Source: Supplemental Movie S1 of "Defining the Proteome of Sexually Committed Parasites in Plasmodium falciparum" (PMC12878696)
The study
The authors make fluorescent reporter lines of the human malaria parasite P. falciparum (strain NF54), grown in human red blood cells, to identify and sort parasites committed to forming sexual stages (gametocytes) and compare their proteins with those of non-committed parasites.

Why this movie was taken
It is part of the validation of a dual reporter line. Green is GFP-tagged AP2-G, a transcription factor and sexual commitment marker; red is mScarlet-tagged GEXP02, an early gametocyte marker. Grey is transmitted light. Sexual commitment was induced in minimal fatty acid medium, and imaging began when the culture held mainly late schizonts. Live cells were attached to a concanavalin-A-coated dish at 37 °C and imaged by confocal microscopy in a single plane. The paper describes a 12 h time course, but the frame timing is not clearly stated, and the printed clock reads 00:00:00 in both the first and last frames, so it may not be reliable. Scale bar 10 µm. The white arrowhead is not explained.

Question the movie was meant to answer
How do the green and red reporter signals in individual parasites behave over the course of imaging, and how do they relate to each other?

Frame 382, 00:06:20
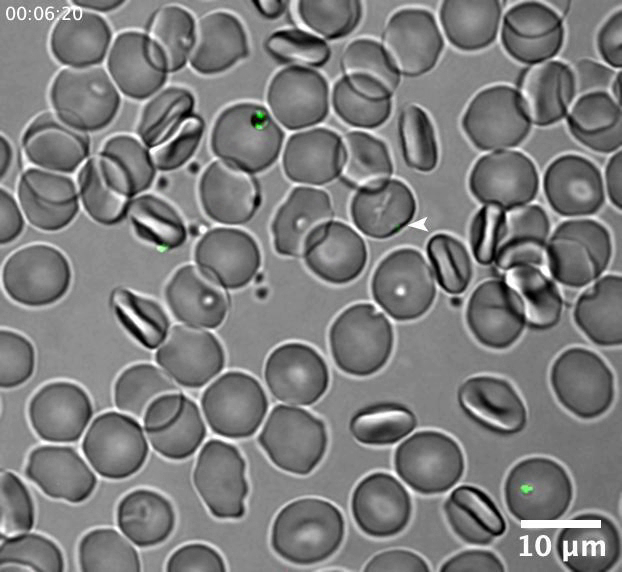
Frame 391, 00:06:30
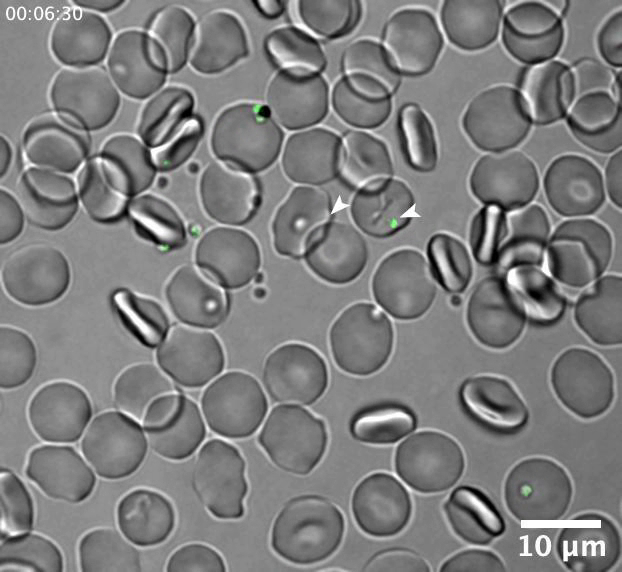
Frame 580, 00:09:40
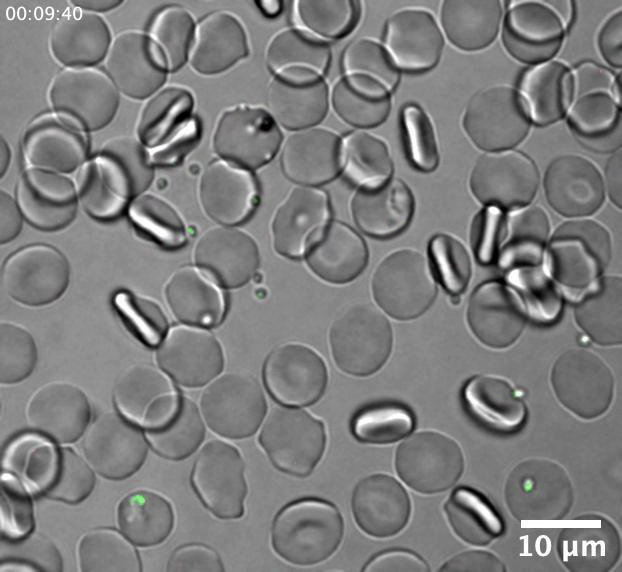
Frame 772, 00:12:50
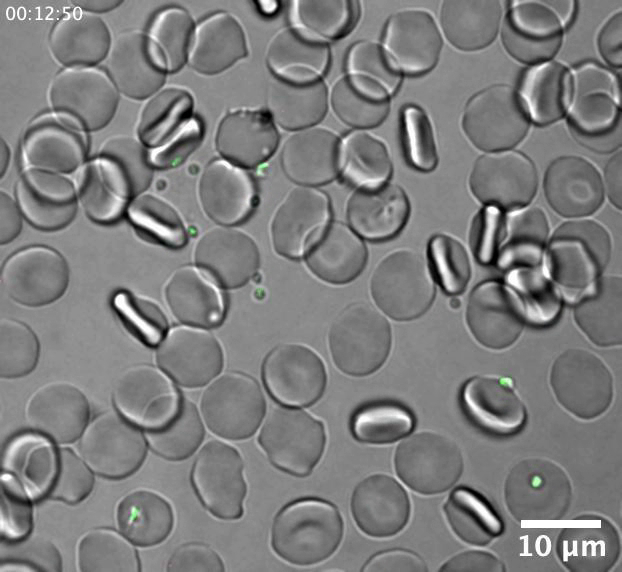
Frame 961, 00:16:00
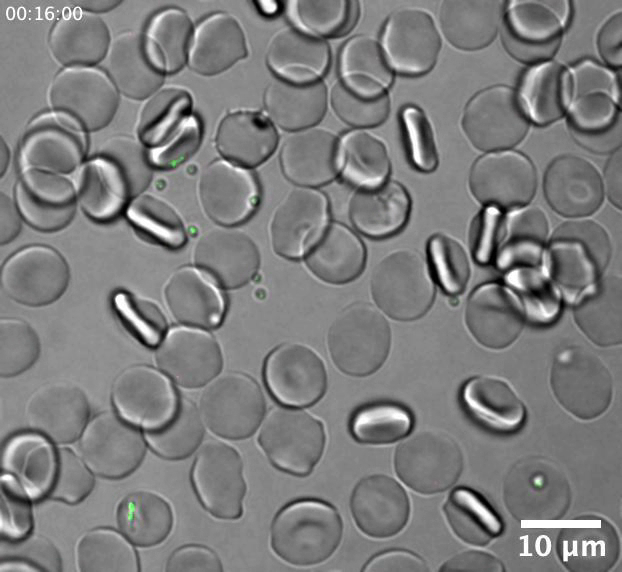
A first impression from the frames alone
An AP2-G-positive merozoite superinfects a red cell already holding an AP2-G-negative parasite. Frames show a GFP-positive merozoite at the rim by 06:20 and about 1 µm inside at 06:30. It is a hollow labelled ring by about 21:00, and at 22:40 the authors' two arrowheads mark it apart from the unlabelled streaks. Established: multiple infection of red cells is common, and a schizont's merozoites usually share one fate. Inference: parasites with different commitment states share one host. They share nutrients and a remodelled membrane, so one could influence the other, and AP2-G sorting would mix two proteomes. The background does not mention mixed-state hosts.

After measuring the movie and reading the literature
Green malaria parasite enters an already infected cell
In one red cell, a malaria parasite carrying a green marker of sexual commitment appears to join an older parasite with no visible green, but one focal plane cannot prove either full entry or that the older parasite is uncommitted.

First, what could not be tested. The movie is a single focal plane with no DNA stain, so full entry, nucleus number and the resident's true AP2-G state cannot be settled. This is one event in one cell.

Malaria parasites leave a burst red cell as merozoites, and each normally enters a new cell. Here one green (AP2-G-GFP) schizont bursts and one merozoite meets a red cell that is not empty: from the first frame it carries branching pale streaks that change shape, the look of a young amoeboid ring. P. falciparum takes this shape within minutes of invasion (PMC12116788).

The first reader's description holds. A body reaches the rim at frame 352, is green at 361, lies at the rim at 382, and by 391 is about 2 µm inside the outline in projection, apart from the streaks at 9 of 9 points. Late in the movie a green body lies within the host at 25 of 25 points, with floating debris excluded, and moves more than attached or free merozoites do. It is only modestly larger than they are in an equal-window test, so my earlier twofold difference is withdrawn; a host-outline test was inconclusive. Arrowheads at 22:40 mark both bodies, and the 12 h panel shows green granules beside a separate unlabelled ring-like body. Two parasites in one red cell is the best reading, at 80-85%.

Calling the resident AP2-G-negative is weaker. It shows no green at 36 of 36 points before entry, while another amoeboid ring shows green at 18 of 36 and four empty cells show no green spots. Against this, the invader itself is undetectable at 35 of 35 points from frame 580 to 922, and amoeboid rings have flexible nuclei. So "no green seen" is shown; "not committed" is inferred, at 60-70%. That the early spot and late ring are one parasite is also inferred.

If about 25% of parasites are committed (Fig. 2B, another reporter line) and the two came from different schizonts, about 37% of double infections would be mixed by chance. A mixed host is expected. Nothing here tests whether one parasite affects the other.

The source pictures the event in Fig. 2A but describes its arrows as tracking green merozoites and rings, without mentioning double infection; one arrow marks an unlabelled parasite present from the start. Figs S1-S3 and the checklist add nothing on it. The result is a single case of a known kind, mainly a caution for reading Fig. 2A.

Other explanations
1. Merozoite stuck above or beneath the host, not inside (10-15%). For: single plane; extracellular merozoites also show patchy or hollow green; size difference is modest in the fair test. Against: larger movement within the host outline.

2. The resident is AP2-G-positive with its nucleus out of plane (30-40%). For: nuclei of amoeboid rings are flexible and can span limbs (PMC12116788); signal flickers in the bottom-left ring. Against: 0 of 36 before entry; unlabelled body still apart at 22:40 and in the 12 h panel.

3. The late green ring is part of the resident, not the invader (about 10%). For: 35-point gap; limb bridges can be too thin to see. Against: a green body had already been seen apart from the streaks.

4. Floating green bodies (under 3%). They touch the rim at about 1231-1270, but internal green is present from 1180-1201 and at 25 of 25 points when they are excluded.

5. Focus jumps (391, 1450) alter detection of green, but four empty cells stay free of green spots throughout.

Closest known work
Nearest opened: PMC12878696 (the source) pictures the same event in Fig. 2A without describing superinfection.

PMC12116788 (opened, keyword passages): P. falciparum turns amoeboid within minutes of invasion, with thin limb bridges and nuclei spanning limbs. Same shape as the resident; the passages read do not treat mixed commitment.

PMC4552133, PMC3659030, PMC9045723: opened by keyword, nothing on mixed double infection in what was returned.

PMC8206130 and PMC3515438: abstracts only, live invasion imaging.

Established knowledge, not tested here: red cells can hold several P. falciparum parasites, and one schizont's merozoites usually share a fate. Left as new: only one live example of an AP2-G-positive merozoite joining an occupied cell, which I did not find described elsewhere in nine searches of openly licensed abstracts.

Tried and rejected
Hollow green ring as proof of an intracellular stage: rejected, extracellular merozoites can look alike. Twofold size difference: withdrawn after the equal-window test. Lack of green as proof of AP2-G negativity: rejected (35-point blank of the invader). Host rounding or echinocytosis as proof of entry: measured, inconclusive. Clock read as hours: rejected, since a merozoite cloud moving between points fits seconds to minutes (inference). Effect on sorting: no data here; schizonts were sorted.

